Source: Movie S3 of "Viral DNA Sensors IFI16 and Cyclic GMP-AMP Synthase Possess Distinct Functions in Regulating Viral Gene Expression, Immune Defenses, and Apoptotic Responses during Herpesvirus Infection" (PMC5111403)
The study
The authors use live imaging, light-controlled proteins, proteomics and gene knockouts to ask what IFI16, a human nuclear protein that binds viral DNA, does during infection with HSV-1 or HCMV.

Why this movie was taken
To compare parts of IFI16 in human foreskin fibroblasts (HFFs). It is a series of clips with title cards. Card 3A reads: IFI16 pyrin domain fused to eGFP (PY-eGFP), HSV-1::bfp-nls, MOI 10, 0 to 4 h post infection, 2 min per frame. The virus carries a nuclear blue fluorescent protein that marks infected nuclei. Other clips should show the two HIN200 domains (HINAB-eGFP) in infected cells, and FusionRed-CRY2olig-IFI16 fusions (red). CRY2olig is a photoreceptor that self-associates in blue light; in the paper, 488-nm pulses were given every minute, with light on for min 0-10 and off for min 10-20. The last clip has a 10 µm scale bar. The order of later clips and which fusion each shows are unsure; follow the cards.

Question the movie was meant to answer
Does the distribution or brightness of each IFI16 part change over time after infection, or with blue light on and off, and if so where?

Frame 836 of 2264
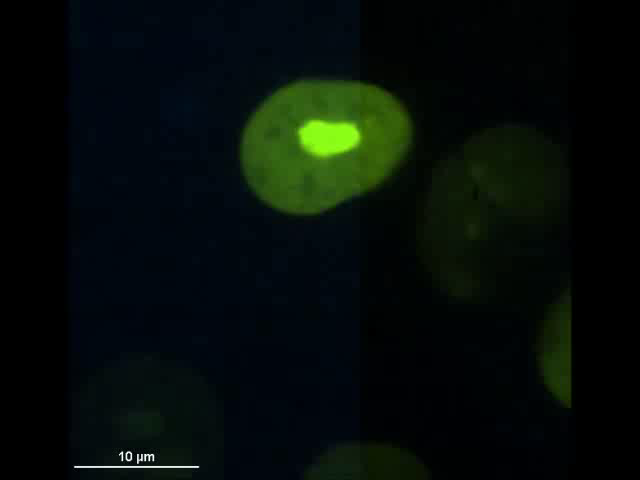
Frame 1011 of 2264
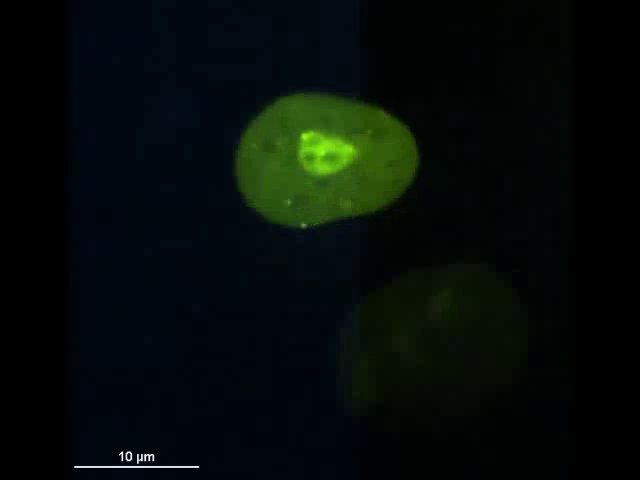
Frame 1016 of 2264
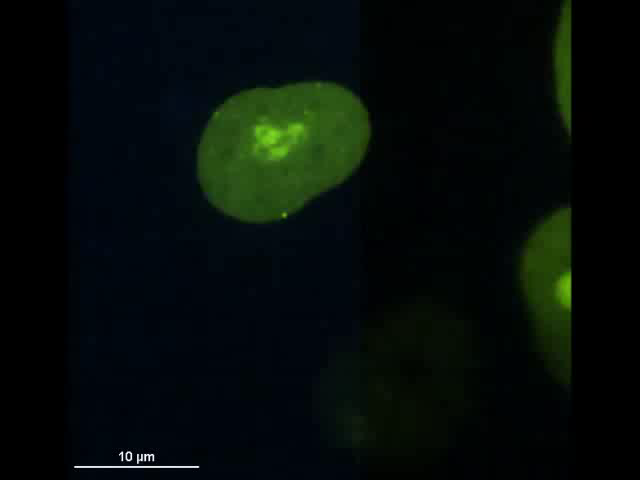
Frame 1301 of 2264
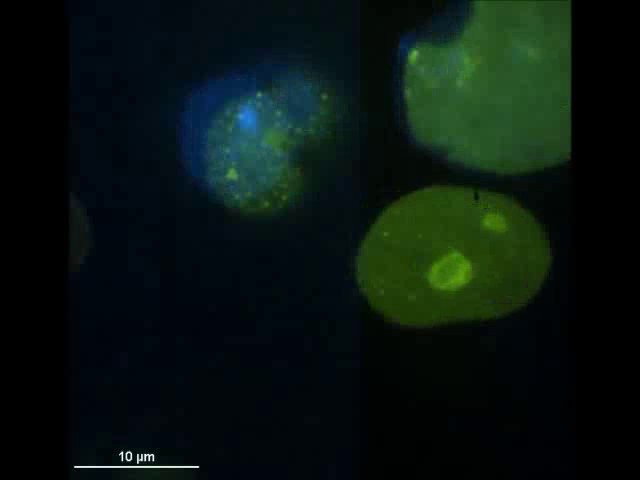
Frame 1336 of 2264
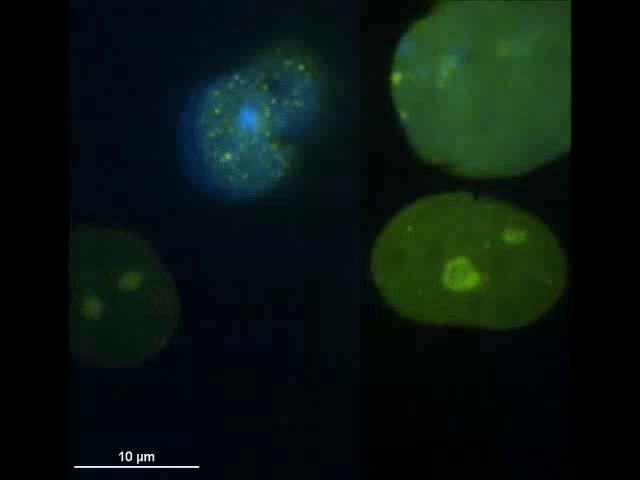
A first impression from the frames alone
The same order of events repeats in two cells hours apart: HINAB puncta, then a hollow, dimming nucleolus. In the first nucleus, rim and interior puncta appear (905-969). Dark pockets then open in the solid nucleolus (969-1011) and it breaks into lobes (1016-1034). In the neighbour the nucleolus stays bright while puncta form (1163-1227), then hollows to a ring and dims (1292-1336). During the first cell's breakup, a neighbour in the same view keeps a compact nucleolus (1034). A repeated, unsynchronised sequence argues against field-wide bleaching or one focus shift. HSV-1 is known to alter nucleoli, but here the change starts before BFP is detectable. Inference: early infection releases HINAB from nucleoli or remodels them, perhaps as part of the same step that lets HIN200 domains bind elsewhere.

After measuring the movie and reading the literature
IFI16 DNA-binding fragment leaves nucleoli during herpes infection
In all three nuclei that could be followed in one herpes-infection clip, a fluorescent DNA-binding fragment of the human protein IFI16 faded from the nucleolus, and in the two whose start was visible small dots appeared first; why it fades is untested, and the same loss for whole IFI16 is already in the source paper.

What cannot be tested comes first. There is no mock HINAB clip, nucleolar marker or z-stack, and cell B never becomes blue. Infection as the cause, and any mechanism, are inferred.

What is seen: IFI16's HIN200 half sits in nucleoli and fades from them in 3 of 3 nuclei that could be followed, all in one clip. In cell A, puncta are visible from about 157-171 min and the nucleolar ratio turns down at 215-218 min, from about 2.65 to 2.0 by 272 min. In cell B, puncta rise at 337 min and ratios fall from 348-359 min; both its nucleoli dim. B is compact while A breaks up, so one field-wide fade cannot explain both. The third nucleus dims, but its start is off-screen. The order 'puncta first' is therefore 2 of 2 timeable nuclei, of which only B is free of saturation.

What went against the first reading: A's nucleolus is display-saturated until after 204 min. The view jumps at 829-833 and at 1013-1017, as A's nucleolus 'breaks up'. Pocket depth does not separate infected from mock, and a mock nucleolus shows a pocket. A measured ring appears in B only. A's remnant rounds up again. Hollowing is not a specific sign. Even d109 nucleoli, which persist, drift down by about 19%.

In the other movies full-length IFI16 loses nucleolar signal as late puncta form, in one followed nucleus in each of Movies 1A and 2C, while mock nuclei stay bright for nine hours. There the whole nucleus soon fades. HINAB does not evidently decrease on the HFF blot (Fig S3B).

The paper states nucleolar elimination for full-length IFI16 and pictures it for HINAB in cell A without comment (Fig 3B). Loss in Fig 3F goes with functional ICP0 for full-length protein. HSV-1 redistributes many nucleolar proteins, and fibrillarin and coilin gather at ICP0-damaged centromeres.

The proposed link, release that lets HIN domains bind elsewhere, is not supported: the nucleoplasm does not brighten, and A's main rise in puncta comes roughly 90 min after emptying. General nucleolar remodelling explains the data at least as well.

What is left as new is small: two further HINAB nuclei and a timing in two. It is a new case of a known kind.

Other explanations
1. General HSV-1 nucleolar remodelling with HINAB as passenger (about 45% as cause, compatible with the description). For: nucleolin, B23, fibrillarin, UBF and Pol I are redistributed, B23 also in HFFs; A fragments, then rounds. Against: no independent marker.
2. HINAB-specific release, or pull to ICP0-damaged centromeres (about 25%). For: HIN puncta overlap centromeres (Fig 3E) and precede dimming; fibrillarin and coilin gather at damaged centromeres. Against: no mass balance, late puncta rise, lag of only 11-22 min in the clean cell.
3. Focus, drift or bleaching alone (about 18%). For: single plane, view jumps at 833 and 1017, B's nucleoplasm falls ~20%, d109 nucleoli drift down ~19%. Against: ratios are normalised, both nucleoli of B dim together, B's large nucleolus falls smoothly with near-constant area to ~1305, and B is bright while A empties. Focus cannot be excluded for part of A.
4. Time- or light-dependent nucleolar stress without virus (about 12%). For: no HINAB mock; B BFP-negative. Against: full-length mock stable for 9 h, but another construct.

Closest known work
Nearest: PMC5111403 (source, opened): states nucleolar elimination with puncta for full-length IFI16 and pictures HINAB loss in one cell. Left as new: the loss seen in two further HINAB nuclei and its timing in two; nothing about mechanism.
PMC3019417 (opened): HSV-1 redistributes nucleolin and B23 (UL24-dependent), fibrillarin, UBF, Pol I (UL24-independent). Differs: no IFI16.
PMC3447814 (opened passages): ICP0 damages centromeres, coilin and fibrillarin accumulate there; ICP0 visits nucleoli. Differs: no IFI16 in the passages read.
PMC6650555 (opened passage): nucleolar enrichment is kept by inactive pyrin mutants; no exit in that passage.
PMC5722503 (opened passages): Pol I and early HSV-1/HCMV transcription; no IFI16 exit found.
PMC6343039, PMC5676043 (searched for 'nucleol': no match). PMC4223080 (listing only, not opened).

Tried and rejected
Pocket depth as a hollowing score: did not separate infected from mock. Core<shell as a common ring sign: 0 frames in A, 7 in B. Nucleolar CV: no clear rise in B. Transfer to nucleoplasm: no rise. BFP onset as a clock: rejected, blue moves in steps. Puncta counts are noisy (5-9 peaks in A's earliest frames); the formal puncta onset in A (176 min) is later than by eye (157-171) and its baseline spread is unrealistically small, so it is only a rough guide. Cell C's order: not timeable. d109 as a flat control: it drifts down.

